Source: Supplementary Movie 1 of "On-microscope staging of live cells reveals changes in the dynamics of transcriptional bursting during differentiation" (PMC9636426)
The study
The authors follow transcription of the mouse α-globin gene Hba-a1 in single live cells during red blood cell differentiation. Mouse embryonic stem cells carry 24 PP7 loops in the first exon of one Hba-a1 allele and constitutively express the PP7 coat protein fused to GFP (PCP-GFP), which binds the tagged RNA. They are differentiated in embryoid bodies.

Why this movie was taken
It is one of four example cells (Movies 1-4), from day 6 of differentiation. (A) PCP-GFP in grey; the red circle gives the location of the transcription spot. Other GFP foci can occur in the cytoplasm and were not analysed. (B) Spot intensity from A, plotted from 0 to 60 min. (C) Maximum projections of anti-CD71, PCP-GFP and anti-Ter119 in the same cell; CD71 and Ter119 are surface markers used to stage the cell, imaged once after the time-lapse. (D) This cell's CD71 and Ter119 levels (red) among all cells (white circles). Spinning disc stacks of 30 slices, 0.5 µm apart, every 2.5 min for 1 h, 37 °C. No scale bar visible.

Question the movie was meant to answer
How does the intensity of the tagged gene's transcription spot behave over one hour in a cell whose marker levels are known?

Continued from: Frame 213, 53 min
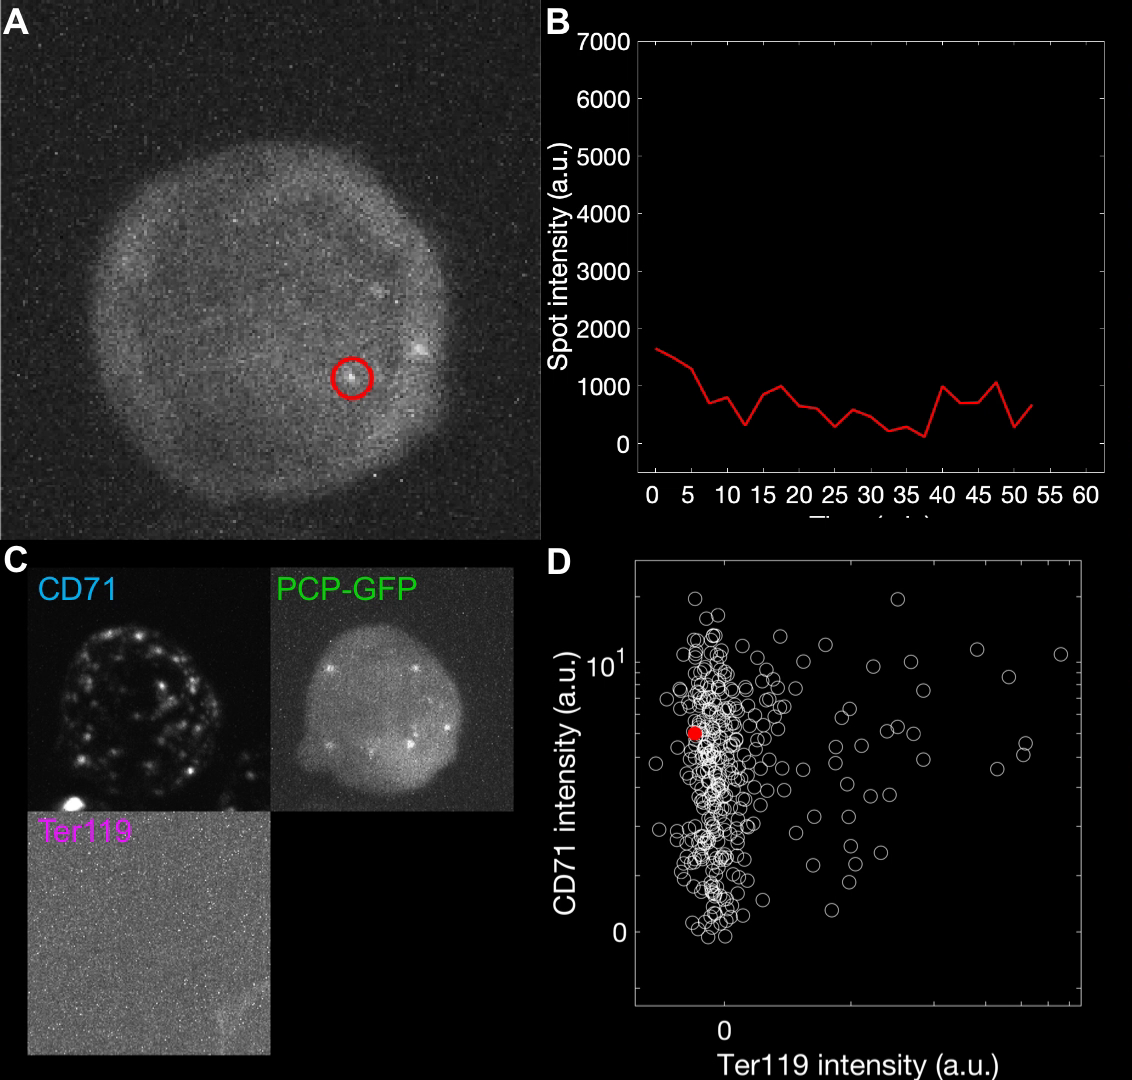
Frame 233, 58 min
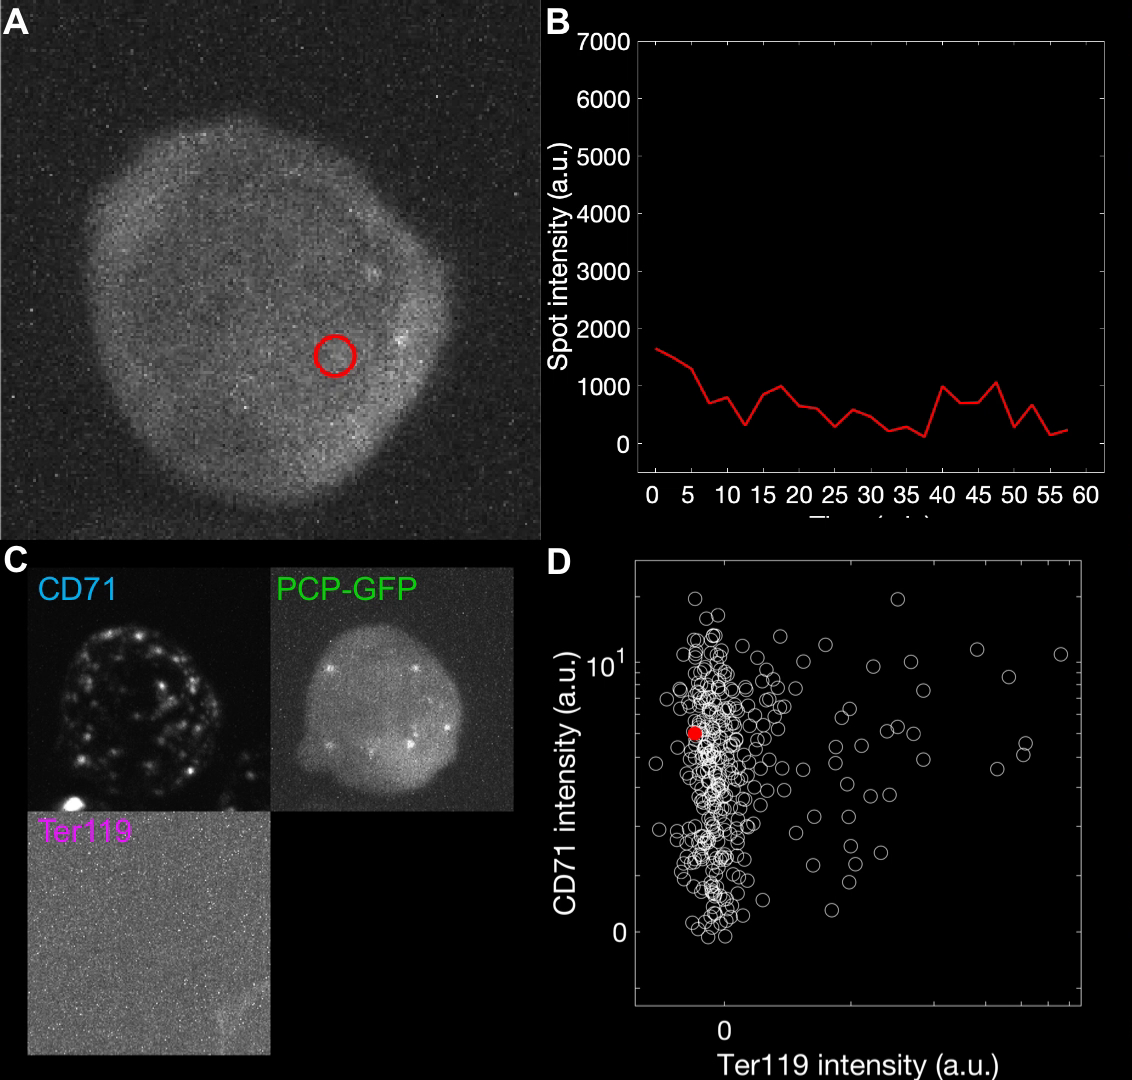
The tagged allele has fallen close to silence again, so the return at 53 min was at most a brief round of initiation. Spot intensity drops from about 675 to 150 at 55 min and reaches only about 235 now. The site does not look wholly empty: at 55 min a faint PCP-GFP point lies off-centre within the circle, about half as bright as at 53 min, and by 58 min only a trace of signal is left. The off-centre point could be the gene with its last RNAs, in which case the 55 min reading is too low. Fading over two samples fits RNAs leaving over a few minutes with little or no replacement, so initiation has probably been absent or very rare, as it was from 32.5 to 37.5 min. Sustained activity from 40 to 47.5 min gave way to one isolated return.

PCP-GFP can still form foci: the cytoplasmic one nearest the gene stays bright at 55 min, and the other fades then reappears as the cell changes shape, again fitting movement.

Over nearly an hour, this CD71-positive, Ter119-negative cell transcribes intermittently, declining from its opening high, with one sustained restart and one brief return. Because this quiet spell is still open, the record cannot say whether another burst follows.

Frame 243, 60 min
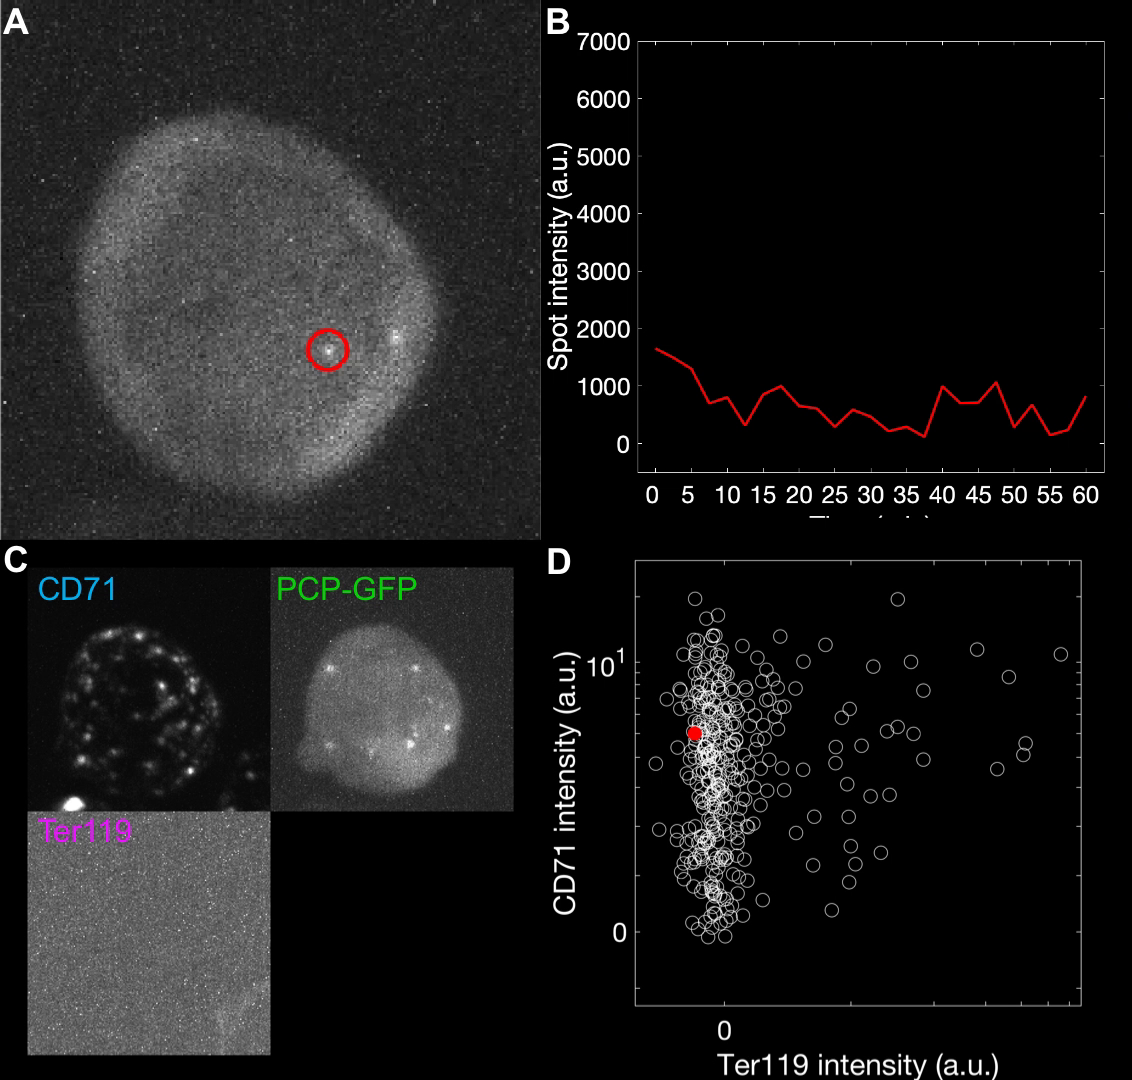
The tagged allele has switched back on, so the quiet spell left open at 58 min was a pause rather than a shutdown. Spot intensity climbs from about 235 to 820, among the largest single-step rises in the record, and a sharp PCP-GFP point returns to the site. It keeps almost the same position relative to the nearest cytoplasmic focus, so it is very likely the same gene, with a few polymerases newly started. The other rim focus disappears as the cell becomes smoother in outline, so better focus could make the spot look sharper but does not readily explain the measured rise.

Filming ends here, so one sample cannot tell a sustained burst from an isolated round like that at 53 min. Over the hour, this CD71-positive, Ter119-negative cell transcribed intermittently: high at first, then weak activity broken by two quiet spells, each followed by a restart. How this relates to stage needs many cells.

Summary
In this CD71-positive, Ter119-negative erythroid cell, polymerases copying the tagged Hba-a1 allele make RNA whose PP7 loops bind PCP-GFP, so spot intensity reports RNA held at the gene. In a human β-globin reporter, polymerases ran at about 2.6 kb per minute and finished RNAs stayed about 2 min more (PMC4210818). If α-globin is similar, an RNA stays roughly 3 min, about one sampling step, so sustained signal still implies repeated initiation.

The gene was active when filming began (about 1,650) and fell to 700 by 7.5 min. It then worked weakly, with traced lows near 300 at 12.5 and 25 min, when a focus was still visible, and was nearly silent from 32.5 to 37.5 min (125-300). It restarted within one step, reaching 1,000 at 40 min, and stayed at 700 or more until 47.5 min. At 50 min no focus was visible. After a brief return at 52.5 min it was quiet again at 55-57.5 min, then rose to about 820 at 60 min. Cytoplasmic foci and diffuse PCP-GFP persisted throughout, so reporter loss does not explain the quiet spells.

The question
The spot's intensity fluctuates: it declines from an opening high, then alternates between weak activity and near-silence, as expected for intermittent, probably bursty transcription. The movie answers this clearly for the overall pattern in this cell. The frames at 0, 35, 45, 50 and 60 min show the high, two empty-looking sites and two active periods. The 37-40 min step is the best evidence for a restart after a longer pause, and the 50-53 min step for a short gap. In the other three example cells the spot reaches about 3,900 to 5,200, so this is the weakest of the four.

It answers only partly for burst timing and size. Sampling every 2.5 min misses short events, small changes in the trace are not always matched by the visible focus, and the opening and final active periods are cut off. Markers were measured once, so one cell cannot link this behaviour to stage.

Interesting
First, the main restart took one step, whereas the opening decline took three. Several polymerases may start together after a pause, while initiation fades gradually. Slow release would also smooth falls but not rises, because loops near the 5′ end light up soon after initiation. The fall to about 30% at 50 min is close to what a sudden stop with a 2 min release would give. Confidence is low. Imaging every few seconds in many cells, with RNA loops of a second type near the 3′ end, would separate initiation from release.

Second, cytoplasmic foci often outshine the transcription site and last for much of the hour, even when the gene is quiet. They could be granules of many α-globin mRNAs, or coat-protein clusters. That they are bright is certain; their content is unknown. RNA FISH for Hba-a1, alongside PCP-GFP cells lacking PP7 loops, would decide.

Third, CD71 lies in separate puncta rather than an even outline. It does so in all four example cells, including one whose Ter119 stain outlines its surface, so a general failure to stain the membrane is unlikely. These could be receptors in endosomes taking up iron, or surface receptors clustered by the antibody. The pattern is clear, but its cause is a guess. Staining on ice with monovalent Fab fragments, with fluorescent transferrin uptake, would test this.

